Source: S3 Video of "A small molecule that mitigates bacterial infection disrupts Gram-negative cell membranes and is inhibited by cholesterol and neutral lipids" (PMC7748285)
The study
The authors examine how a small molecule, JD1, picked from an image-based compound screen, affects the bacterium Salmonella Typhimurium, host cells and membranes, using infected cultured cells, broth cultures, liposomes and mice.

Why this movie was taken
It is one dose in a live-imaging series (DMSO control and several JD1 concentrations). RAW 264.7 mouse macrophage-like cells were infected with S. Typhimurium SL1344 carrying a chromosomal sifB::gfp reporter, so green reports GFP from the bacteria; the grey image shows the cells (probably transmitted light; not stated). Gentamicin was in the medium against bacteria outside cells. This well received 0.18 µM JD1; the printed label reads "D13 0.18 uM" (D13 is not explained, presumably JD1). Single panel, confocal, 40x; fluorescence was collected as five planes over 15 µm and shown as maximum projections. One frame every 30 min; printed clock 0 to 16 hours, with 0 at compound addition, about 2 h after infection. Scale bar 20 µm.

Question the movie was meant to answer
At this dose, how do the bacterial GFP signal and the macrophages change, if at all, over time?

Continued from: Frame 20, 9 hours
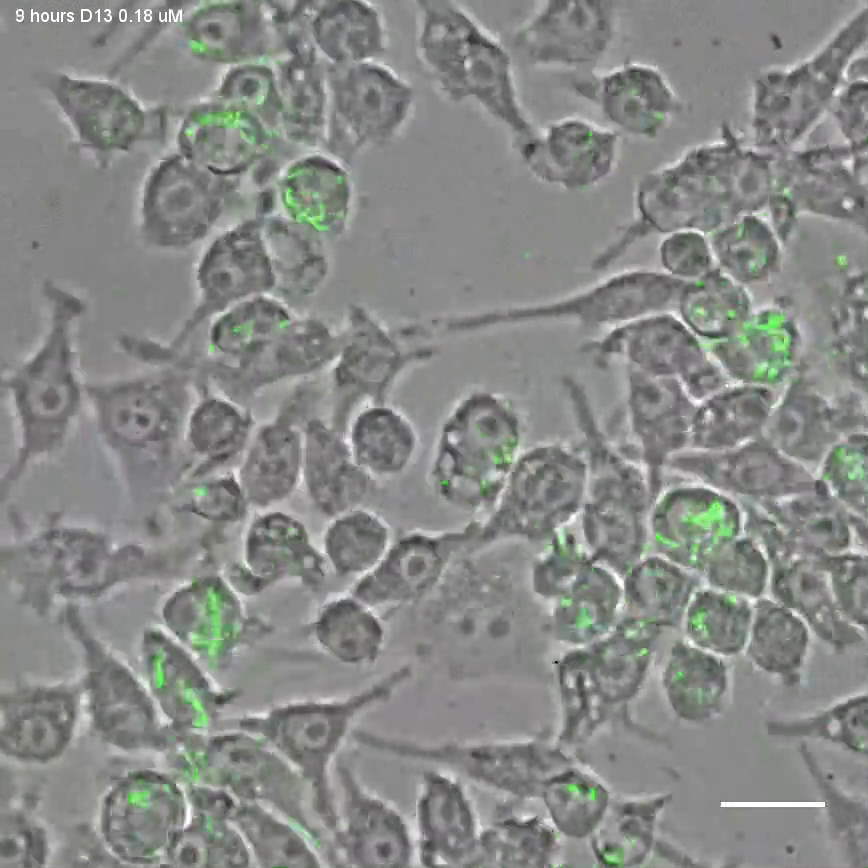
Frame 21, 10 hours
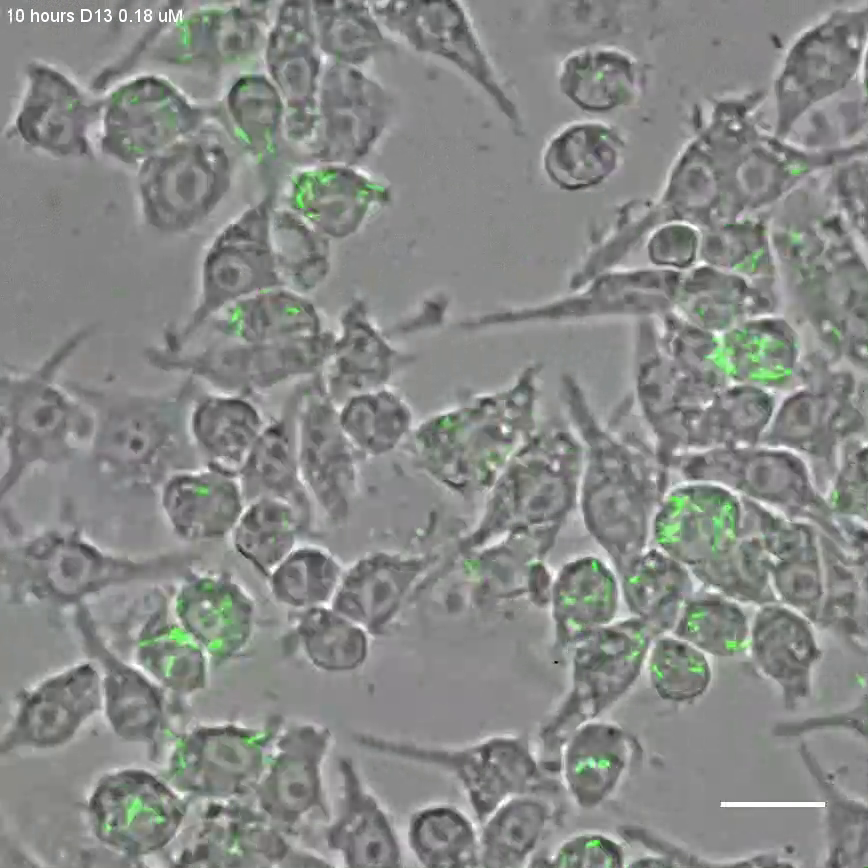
The Salmonella are again being redistributed inside active macrophages, while total GFP does not rise over this half hour, after climbing through the earlier hours. Below the crowded cluster, the thick clump in the heavily loaded host opens into two groups of rods on opposite sides of the cell. In the pair across the open space, the spindle-shaped host shortens and its long band breaks up. Vacuole movement and cell reshaping probably drive both. Further up the cluster, a bright, ragged host becomes compact and smoother as its GFP fills more of the cell, where slow replication may add to clustering.

Hosts respond unevenly. Two lightly infected cells near the top withdraw their processes and round up, through stress or before mitosis. The formerly stressed host spreads again but is granular and vacuolated, without a clear nucleus. The small infected body I suspected was dying is no longer clear; a dark, shrunken fragment lies beside a pale, ragged, faintly infected cell, which fits death but does not prove it.

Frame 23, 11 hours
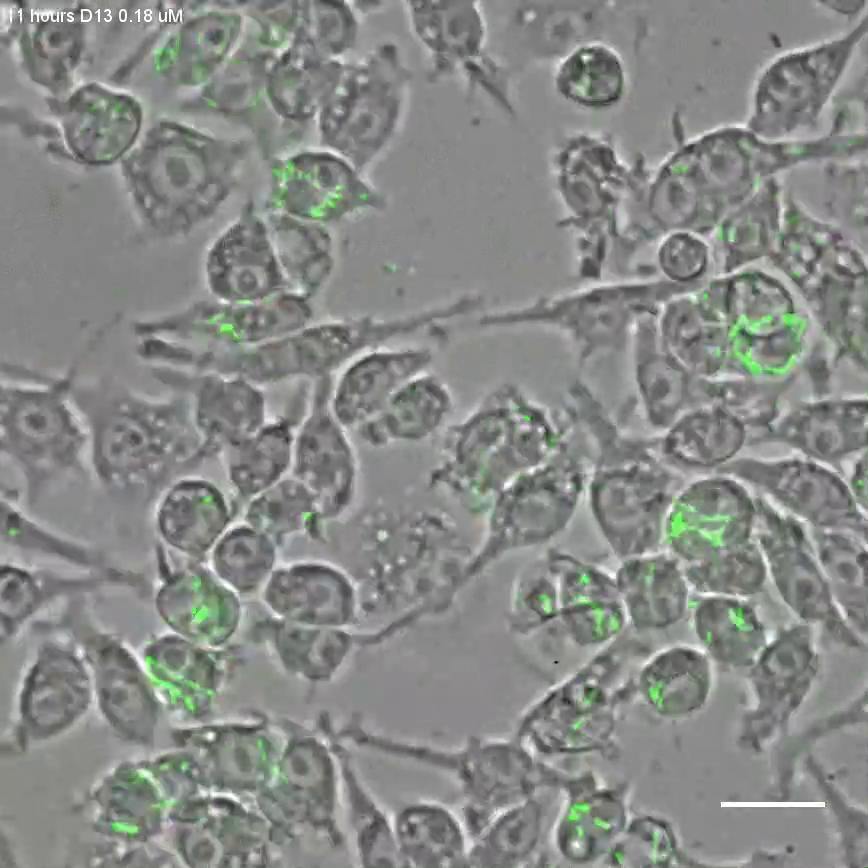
The Salmonella remain concentrated in a minority of hosts and keep being repositioned, while total GFP has levelled off near the value it reached at about 9 hours. Bacterial growth and expression may have slowed, or be balanced by loss and by dilution of GFP. In the bright host further up the cluster, GFP gathers into a thick band at one edge, then spreads into a near-complete ring around the cell's rim, with a rounded, mostly dark neighbour against it. Vacuoles pushed outward around the nucleus would explain this better than new bacteria. Below, the heavily loaded host turns its scattered rods into a branched mass on one side. The infected pair across the open space keeps its load, one host crossed by long streaks, perhaps elongated bacteria or rods end to end.

The formerly stressed macrophage contracts, still ragged and vacuolated, and shows little GFP. Near the dark fragment, the pale cell is lost from view and a small GFP-containing body now lies against an infected macrophage, possibly debris being engulfed. Of the two rounded cells near the top, one respreads raggedly and the other stays round; neither has divided, so my mitosis option weakens.

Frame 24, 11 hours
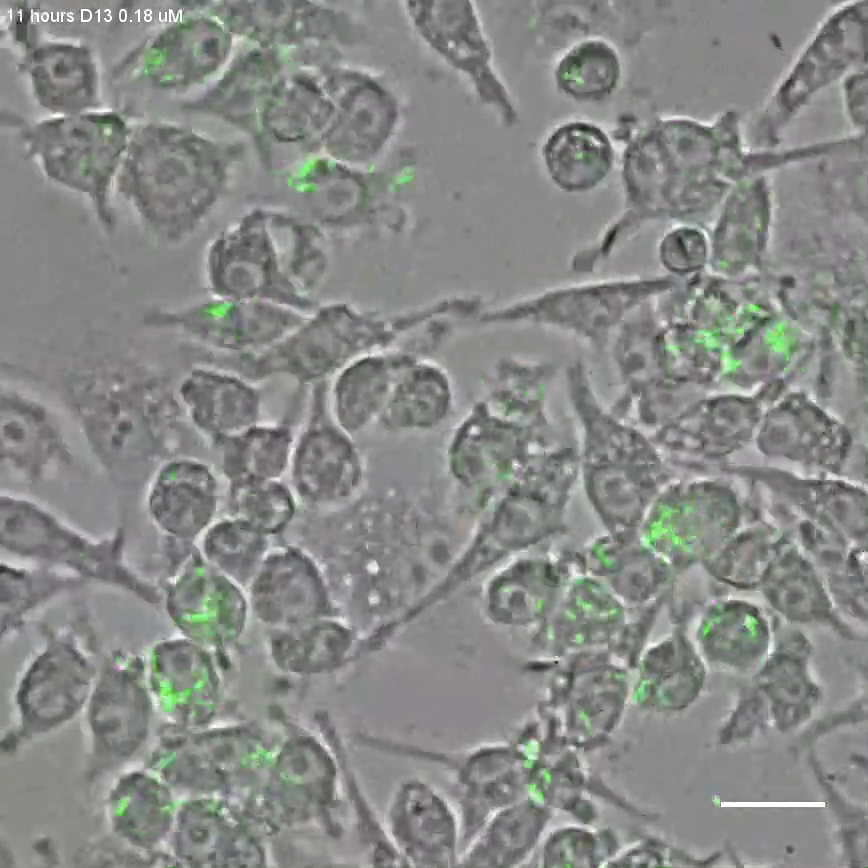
The Salmonella-loaded macrophages are reshaping again, moving their bacteria without a clear rise in total GFP. In the cluster, the bright ring breaks up within half an hour: one thick clump lies beside a visible nucleus, and other patches spread over the adjoining, now granular and ragged area. The ring was therefore transient, as vacuole repositioning would predict, though a host losing its integrity could also scatter bacteria. Below it, the heavily loaded host stays intact while its branched mass loosens into finer patches on one side.

Near the top, an infected host with scattered rods flattens around a clear nucleus, with bacteria now gathered toward opposite ends. The raggedly respread, lightly infected cell rounds up again, and its neighbour remains round, so stress is plausible but neither has visibly died. Elsewhere, a round infected cell respreads.

At the lower edge, a bright clump appears among ragged cell processes, perhaps in a moving or dying host. The infected pair changes little.

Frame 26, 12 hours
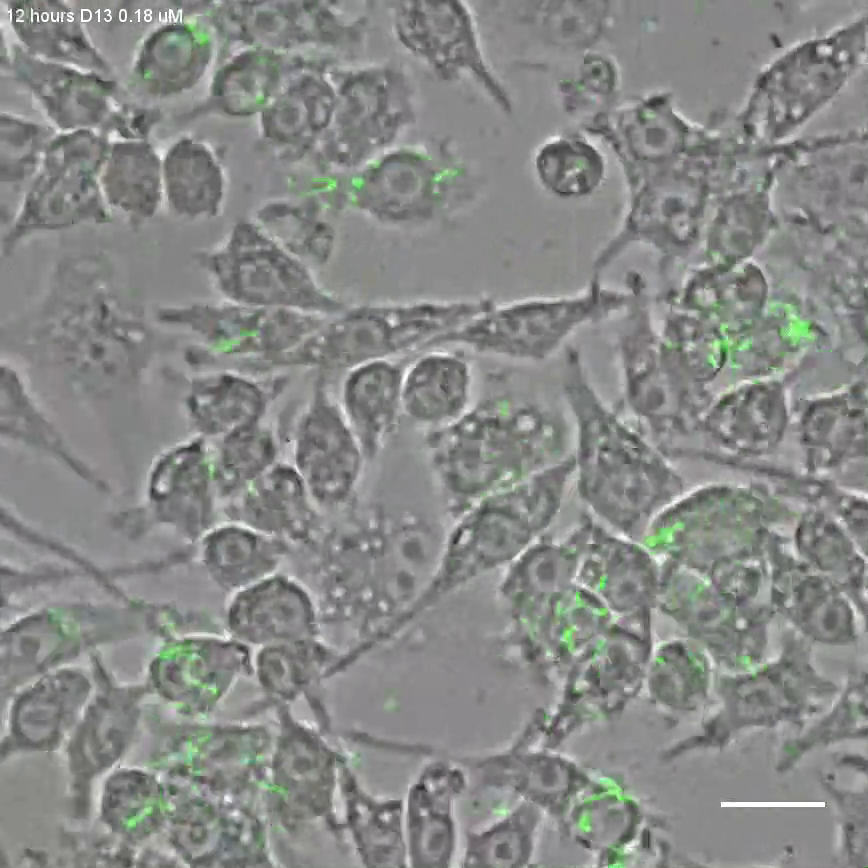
The hosts now diverge: one signal-free macrophage completes division while an infected one probably dies, and Salmonella persist in the loaded minority at 0.18 µM JD1. Near the top, a large, spread cell without GFP rounds into a smooth sphere, then becomes two small, touching cells, all within about an hour, as expected for mitosis. Of the two long-rounded, lightly infected cells, one stays round for another half hour, then only a small shrunken body with faint GFP remains in its place. Its partner stays round.

In the cluster, the ragged area resolved briefly into two rounded hosts, each carrying bacteria, before becoming irregular again, so my concern about lost integrity weakens. The lower-edge clump proves to lie in an intact macrophage, its thick band becoming a rim with long streaks. The heavily loaded host spreads while its bacteria stay at one pole. In the infected pair, one host remains bright; the other is no longer identifiable beside it, perhaps stretched into a nearby, dimmer cell. Overall GFP shows no clear rise.

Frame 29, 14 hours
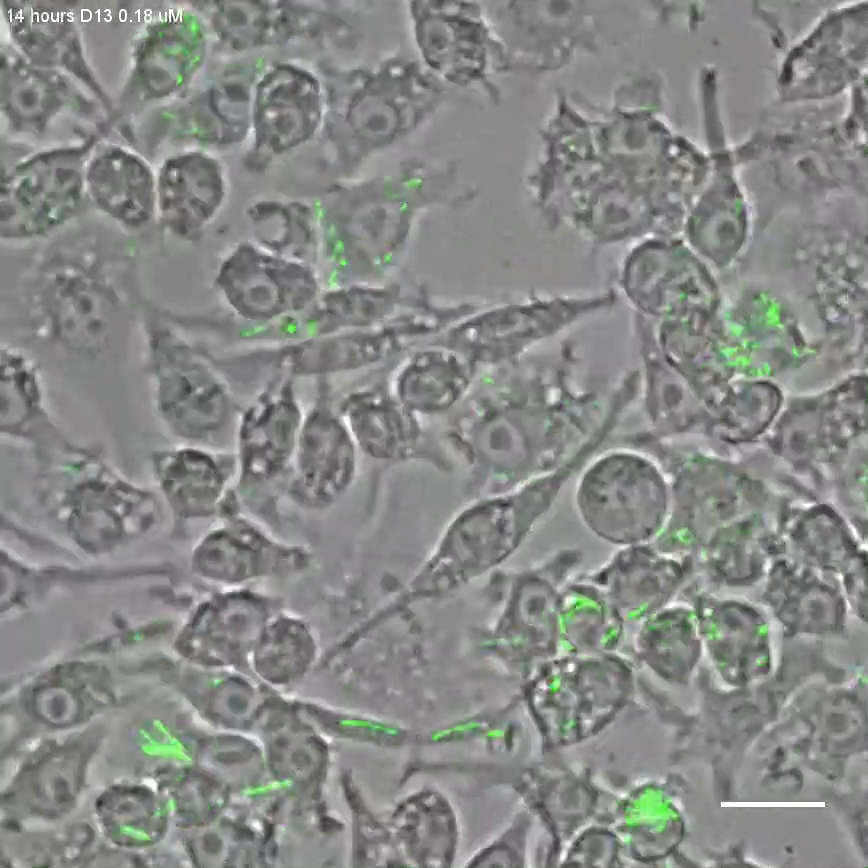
Some Salmonella are probably elongating without separating, while their hosts keep reshaping at 0.18 µM JD1. In the lower part of the field, straight GFP streaks roughly 10 µm long, too long for ordinary single rods, lie end to end in a thin macrophage process and fan out in a neighbouring host. Strain SL1344 is known from other work to filament inside macrophages, partly through a hisG mutation (PMC12345169), so this needs no effect of JD1. Chains of rods remain possible. At the lower edge, one host's rim of bacteria condenses into a dense mass in a rounded cell; this fits clustering with slow replication.

The infected pair across the open space can no longer be traced, after its bright host stretches out with straight streaks inside. In the crowded cluster, the bright host further up is still ragged, its bacteria dispersed, and a spread, signal-free macrophage rapidly rounds into a large, smooth sphere without a clear nucleus, probably entering mitosis, though lytic swelling is possible. Near the top, the shrunken body and its rounded partner are no longer distinct beside a large ragged group; the partner may have respread or been engulfed.

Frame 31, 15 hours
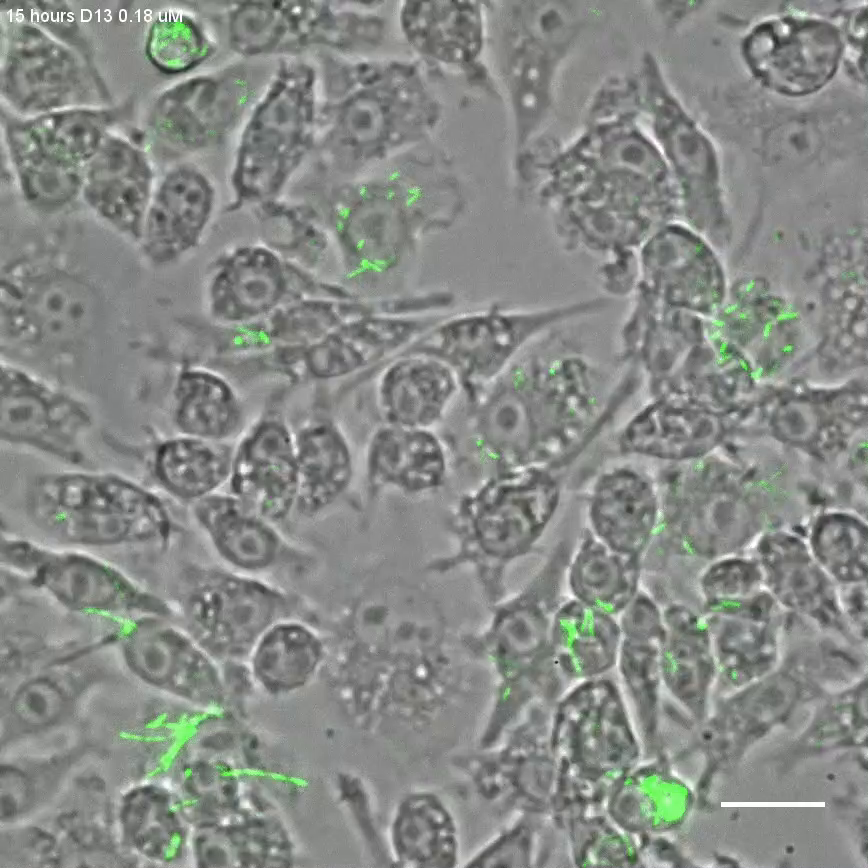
Some Salmonella are probably growing without separating, while others stay packed in a few hosts at 0.18 µM JD1. In the lower cluster, one straight streak lengthens stepwise from about 9 to 12 to 18 µm within an hour, and the neighbouring fan grows into a larger, branched bundle. Such lengthening supports filamentation over a chance line-up of rods. A tilted filament turning flat could add length, and a dimmer stretch along the streak leaves joined rods possible. The thin host process withdraws, and similar rods appear beside a cell body nearby, perhaps carried back with it.

The large smooth sphere is replaced by a smaller smooth cell above adjoining round ones, which then regain nuclei; this fits division and argues against lytic swelling. Near the top, an infected macrophage rounds up, then shrinks to a dark, compact body full of GFP, possibly dying. At the lower edge, the dense mass persists in its rounded host. The ragged bright host in the upper part of the crowded cluster keeps its rods but has no clear outline, so its integrity is doubtful.

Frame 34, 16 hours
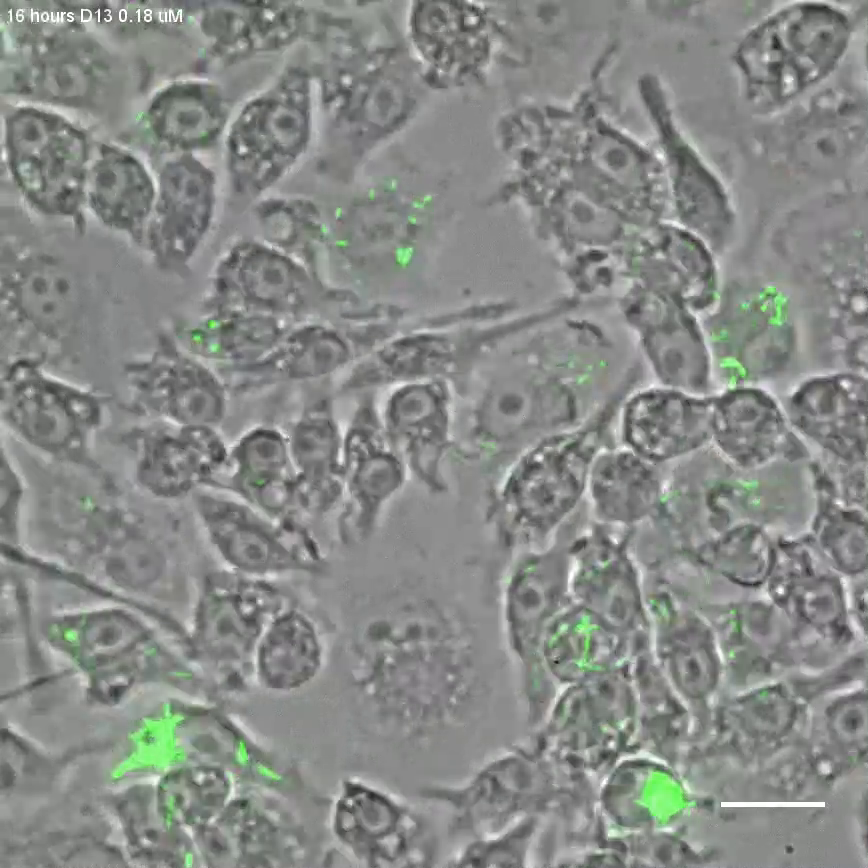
Salmonella persist to the end of the movie, increasingly concentrated in two hosts at 0.18 µM JD1. The lower-edge mass persists, the fan of filaments gathers into a dense, spiky mass, and together they now hold nearly half of all GFP, while signal elsewhere fades. The long streak reaches about 21 µm, then gives way within half an hour to shorter pieces. Filaments may have separated into shorter bacteria, but bending, tilting or host contraction could also break up the line, so filamentation stands without proof. In the DMSO-control movie, similar long streaks appear and GFP ends about eight times higher, which fits partial restraint by JD1; single fields with different starting loads cannot prove it.

The cluster's bright host regains a smooth outline, with bacteria in two groups, so I was wrong to doubt its integrity. Near the top, the dark, GFP-filled body shrinks, loses most signal and disappears, which fits death followed by detachment or engulfment. In the cluster, a flat infected macrophage's nuclear outline fades around a dark body no larger than a nucleolus, then a dark curved fragment appears; it is possibly dying, though an overlying neighbour could mislead. Most hosts survive.

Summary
Salmonella occupy vacuoles inside macrophages, where (from other work) acidity and scarce nutrients induce SPI-2 genes such as sifB. At 0 hours, these hosts held faint, scattered GFP dots. Total GFP then climbed steadily, roughly 13-fold by about 9 hours, through promoter induction, GFP accumulation and probably replication. From then on it stayed near that level. A loaded minority came to hold most of the GFP, and their bacteria repeatedly clumped, dispersed and gathered at cell edges. Such reversals fit vacuole movement and host reshaping better than bursts of growth or killing. Both infected and signal-free macrophages divided, sometimes giving daughters unequal loads. Around 13 to 14 hours, some bacteria formed long streaks. By the end, two dense masses held nearly half the GFP, while signal elsewhere had fallen to about half its 9-hour level. A few hosts probably died, but most survived, and several apparent deaths proved to be reversible rounding or raggedness. The macrophages became more crowded, and many were granular or contained pale vacuoles.

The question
At 0.18 µM JD1, bacterial GFP rose for about 9 hours, then reached a plateau as it faded in many hosts and built up in two. No mass host death followed; macrophages moved, divided and mostly remained intact. In the DMSO-control movie, GFP kept rising, many hosts filled with bacteria, and the field ended about eight times brighter. At 0.56 and 5 µM, it peaked near 8 hours and then fell by half or more. This order fits partial, dose-dependent restraint at 0.18 µM, acting mainly on later accumulation. Each movie is one field with its own starting load, and equal display scaling is not stated, so replicates are needed. GFP combines bacterial number with promoter activity and does not prove viability. Vacuole-like spaces also appear in DMSO-treated cells, so they do not by themselves indicate drug damage.

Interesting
1. Some Salmonella probably filament: one streak lengthened from about 9 to 21 µm in 1.5 hours, then broke into shorter pieces. Strain SL1344 is known to filament inside macrophages, partly through a hisG mutation (PMC12345169), and long streaks also appear in the DMSO movie, so JD1 need not be the cause. Confidence is moderate, since chains or tilting could mimic this. Membrane and DNA stains, with a hisG-repaired strain, would test it.

2. Infected macrophages sometimes divide unequally, as at 8 and 9 hours. This could create lightly loaded hosts without bacterial killing. Confidence is fairly high for the divisions, lower for exact loads. Nuclear-labelled hosts, lineage tracking and bacterial counts per daughter would test it.

3. Many late macrophages contain pale, vacuole-like spaces, including some without visible GFP. A few very flat cells show one large, pale nucleus with two or three dark bodies, probably nucleoli. Vacuolation could reflect activation, ageing culture or infection; large nuclei could reflect spreading or extra DNA. Confidence is moderate for the appearance, low for cause. Uninfected cells with and without JD1, lysosome dyes and a DNA stain would separate these.

